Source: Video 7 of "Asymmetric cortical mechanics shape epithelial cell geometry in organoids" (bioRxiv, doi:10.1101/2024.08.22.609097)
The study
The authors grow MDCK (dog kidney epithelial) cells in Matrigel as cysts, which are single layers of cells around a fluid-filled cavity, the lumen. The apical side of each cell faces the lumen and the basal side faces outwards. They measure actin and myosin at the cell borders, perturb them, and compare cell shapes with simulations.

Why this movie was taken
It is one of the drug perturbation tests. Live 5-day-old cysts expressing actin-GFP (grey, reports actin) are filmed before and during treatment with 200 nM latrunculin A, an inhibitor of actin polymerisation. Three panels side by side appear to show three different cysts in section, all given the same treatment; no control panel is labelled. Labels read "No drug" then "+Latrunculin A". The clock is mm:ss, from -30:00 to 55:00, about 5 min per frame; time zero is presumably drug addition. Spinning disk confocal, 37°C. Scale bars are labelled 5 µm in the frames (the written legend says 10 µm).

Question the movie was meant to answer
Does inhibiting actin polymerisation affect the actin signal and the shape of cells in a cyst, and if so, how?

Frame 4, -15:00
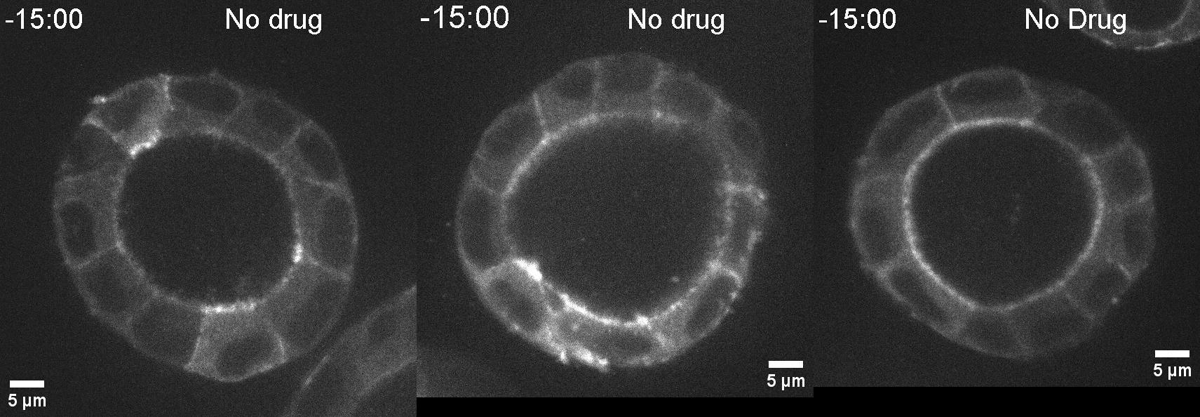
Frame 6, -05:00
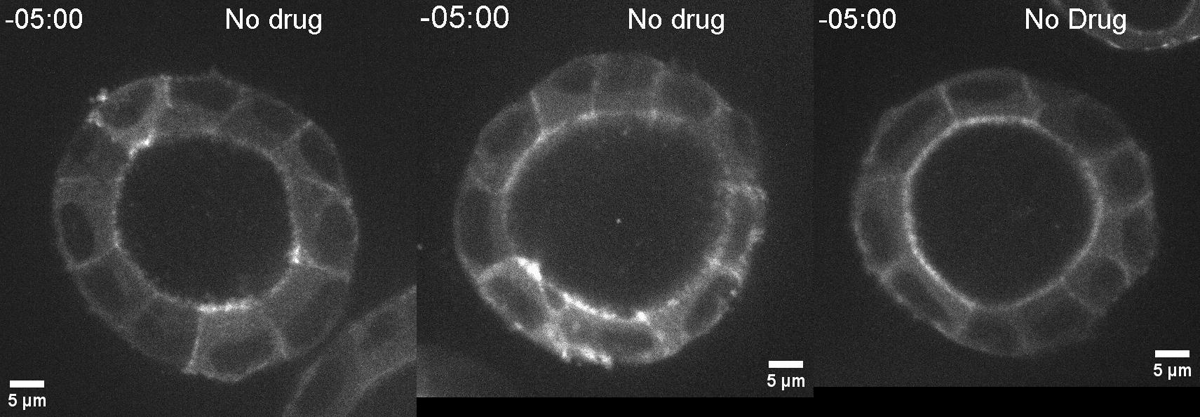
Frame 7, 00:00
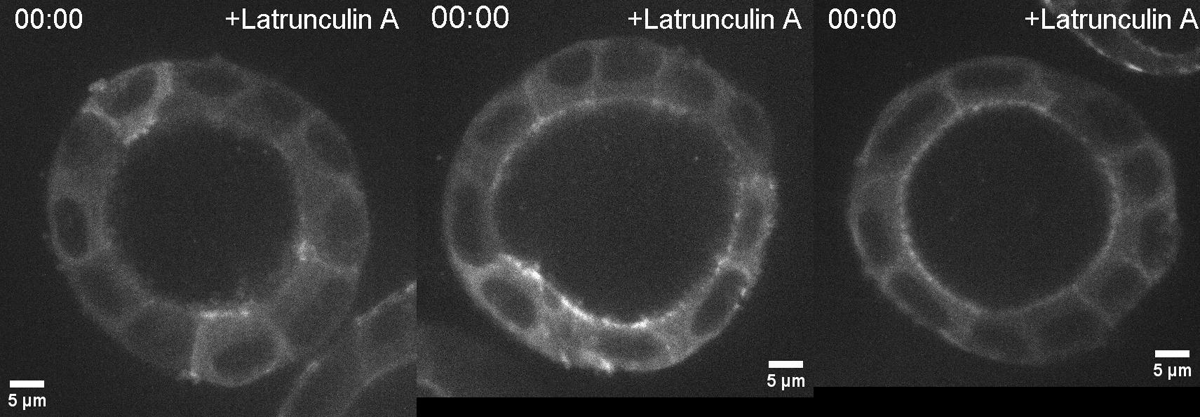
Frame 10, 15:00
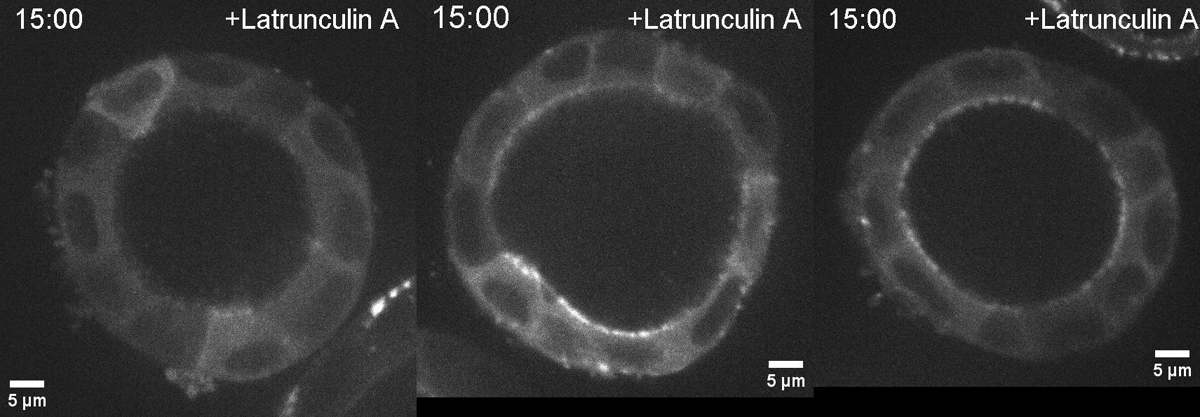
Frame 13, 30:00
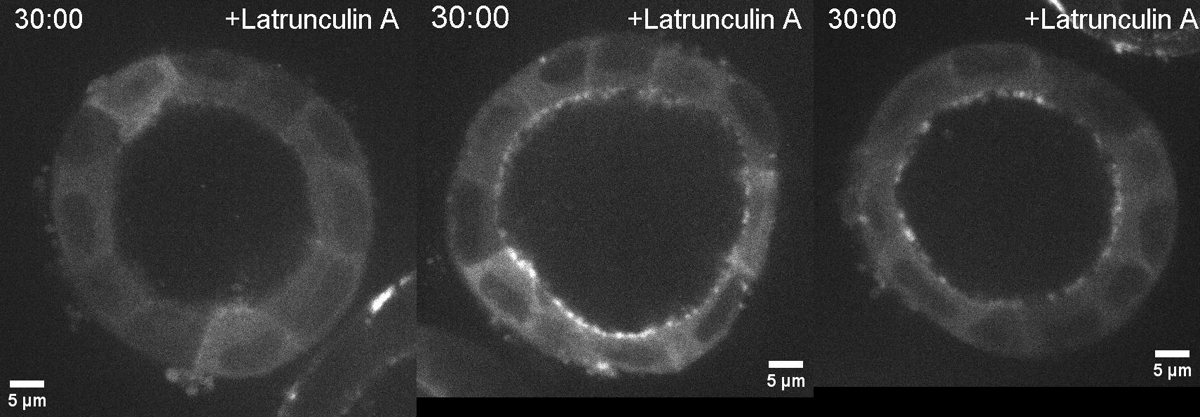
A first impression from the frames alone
Apical actin passes through a smooth intermediate before it fragments into beads. Seen: the beaded, clumped apical band at -05:00 flattens at 00:00 and is a thin, smooth line at 05:00 to 10:00. From about 15:00 on the lower-left cell, and by 30:00 along the line, it becomes beaded again. So texture changes beaded to smooth to beaded, which is not a simple progressive loss. The smoothing coincides with the lumen jump. Inference: stretch may unfold microvilli or ruffles (a membrane reservoir), or fast-turnover microvillar actin may be lost first and leave a thin cortex that later ruptures into foci. The early and late beads could therefore be different structures. A focus shift could alter the apparent thickness at 00:00, but does not easily explain the later re-beading.

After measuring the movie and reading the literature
Actin line thins, then beads; early beading unproven
Under an actin-blocking drug the inner actin band of kidney-cell cysts ends up as dots in every stretch measured, but the claimed earlier change from dots to a smooth line held at dot scale in only 1 of 5 stretches; one cyst does show a thinner band for about 15 minutes, for reasons this movie cannot settle.

Latrunculin blocks actin assembly, so the apical band lining the lumen should weaken and break. The first reader saw beads, then a smooth line, then beads again in the middle cyst. The tests that could name the cause (z-stack, membrane or ezrin marker, vehicle control) do not exist in these files.

What is seen. The last step is solid: bead-scale variation rises above its whole pre-drug range in 5 of 5 arcs from two cysts and in Movie 8, apparently another plane of one of them. The first step is not. Bead-scale variation at 5-15 min drops below the pre-drug range in 1 of 5 arcs, and not in the bright lower arc the reader named (0.091-0.093 against 0.081-0.103). There the early texture is coarse clumps. What does change there is band width (8.2-9.7 to 7.2-7.3 px), contour roughness (0.54-0.99 to 0.43-0.49 px) and coarse variation (0.116-0.145 to 0.100-0.107). Narrowing occurs in 3 of 3 arcs of the middle cyst and 0 of 2 of the right; straightening in 3 of 5. A cruder contour method did give the claimed U shape, but it missed the ridge in hazy frames. The lower-left cell is not smoother by measurement, and its re-beading at 15 min is not confirmed.

What it may mean. The cyst enlarges as the drug arrives: middle lumen section from 25.1k to 41.1k px within two frames, outline up 15%. Enlargement should flatten the surface and may alter the plane cut. Before any drug, width in the named arc already rises as lumen area falls (r = -0.95, six frames), and cell profiles there change at the drug step. But by hand from checks this relation is negative in only 3 of 5 arcs and weakly positive in the two other middle-cyst arcs, so I put geometry at about 45%. Unfolding of microvilli (20%) and early loss of fast-turnover actin (20%) remain open. Against unfolding, the right lumen grows 47% without its arcs narrowing beyond the pre-drug range, and its beads appear while lumen size is steady.

The source paper reports loss of apical actin and draws the end state as a dashed band, with a beaded band at 1 h in Supp. Fig. 5. It shows no intermediate. Outside it, the nearest opened work is in-vitro myosin-driven compaction of actin into foci (PMC3545444), a possible route to the beads, untested here.

Verdict: late fragmentation is real and already in the paper; a thinner, straighter stage is measurable in one cyst, cause undecided; beaded-to-smooth as stated is not supported at bead scale.

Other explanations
A. Stretch unfolds microvilli or ruffles, about 20%. For: thinning and straightening coincide with the lumen jump; straightening in 3 of 5 arcs over two cysts. Against: the right lumen grows 47% in area from -5 to 5 min but neither of its 2 arcs narrows beyond the pre-drug range; right-cyst beads appear at 15-20 min while the lumen stays about 31-32k px; Movie 8 beads persist in a still larger lumen. No microvillus marker.

B. Fast-turnover protruding actin is lost first, leaving a thin cortex that later breaks, about 20%. For: right-cyst ridge brightness falls roughly 30-37% by 0-10 min while the band stays continuous; left-cyst clumps disappear on drug. Against: in the named arc ridge brightness hardly falls (140 to 133-136). Actin-GFP cannot separate microvilli from cortex.

C. Noise or arc-tracking error, about 15%. For: only 1 of 5 arcs falls at bead scale, and two methods disagree. Against: width, contour and coarse variation in the named arc leave the pre-drug range together.

D. Osmotic or vehicle effect at medium exchange: untestable, no vehicle control; could drive the inflation in any version.

Early and late "beads" as different structures: descriptively favoured in the named arc (coarse clumps early, fine beads late); molecular identity untested.

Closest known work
Nearest: the source preprint (opened), same experiment, shows continuous to dashed apical actin. Left over: a transient thinner, straighter stage measured in one cyst, cause unknown.
PMC10690596 (opened by keyword): epithelial domes with 1 uM latrunculin A, AFM at 10 min; actin needed to sustain domes. Same: latrunculin on a dome with a lumen. Differs: domes contracted; passages read give no actin texture sequence.
PMC3545444 (opened by keyword): myosin filaments fragment and compact membrane-bound actin into foci over about 20 min in vitro. Same: thin actin layer ending as foci. Differs: reconstituted, no latrunculin.
PMC12238380 (opened; no match for latrunculin or microvilli): lumen nucleation and fusion in MDCK cysts and other organoids.
PMC7156592 (opening only, not opened): names microvillus/wrinkle unfolding as one model of membrane supply.
Searches cover titles and abstracts of open papers only.

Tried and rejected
Polar lumen contours failed on the middle and left cysts and were discarded; thresholded areas and ridge tracing replaced them. The left cyst was left out of texture counts because its apical signal after drug is near cytoplasm level (threshold-method fine CV about 0.14 before, 0.08-0.11 after). Clipping and repeated frames rejected. Movie 8 rejected as an independent cyst: template match 0.76-0.81 to the right panel versus 0.67 (middle) and 0.57 or less (left) in a check, with a matching layout in a check. Calling the smoothing simply an artefact of section drift was dropped: the width-area relation supporting it holds in 3 of 5 arcs and in only 1 of 3 middle-cyst arcs. Searches found no direct precedent.

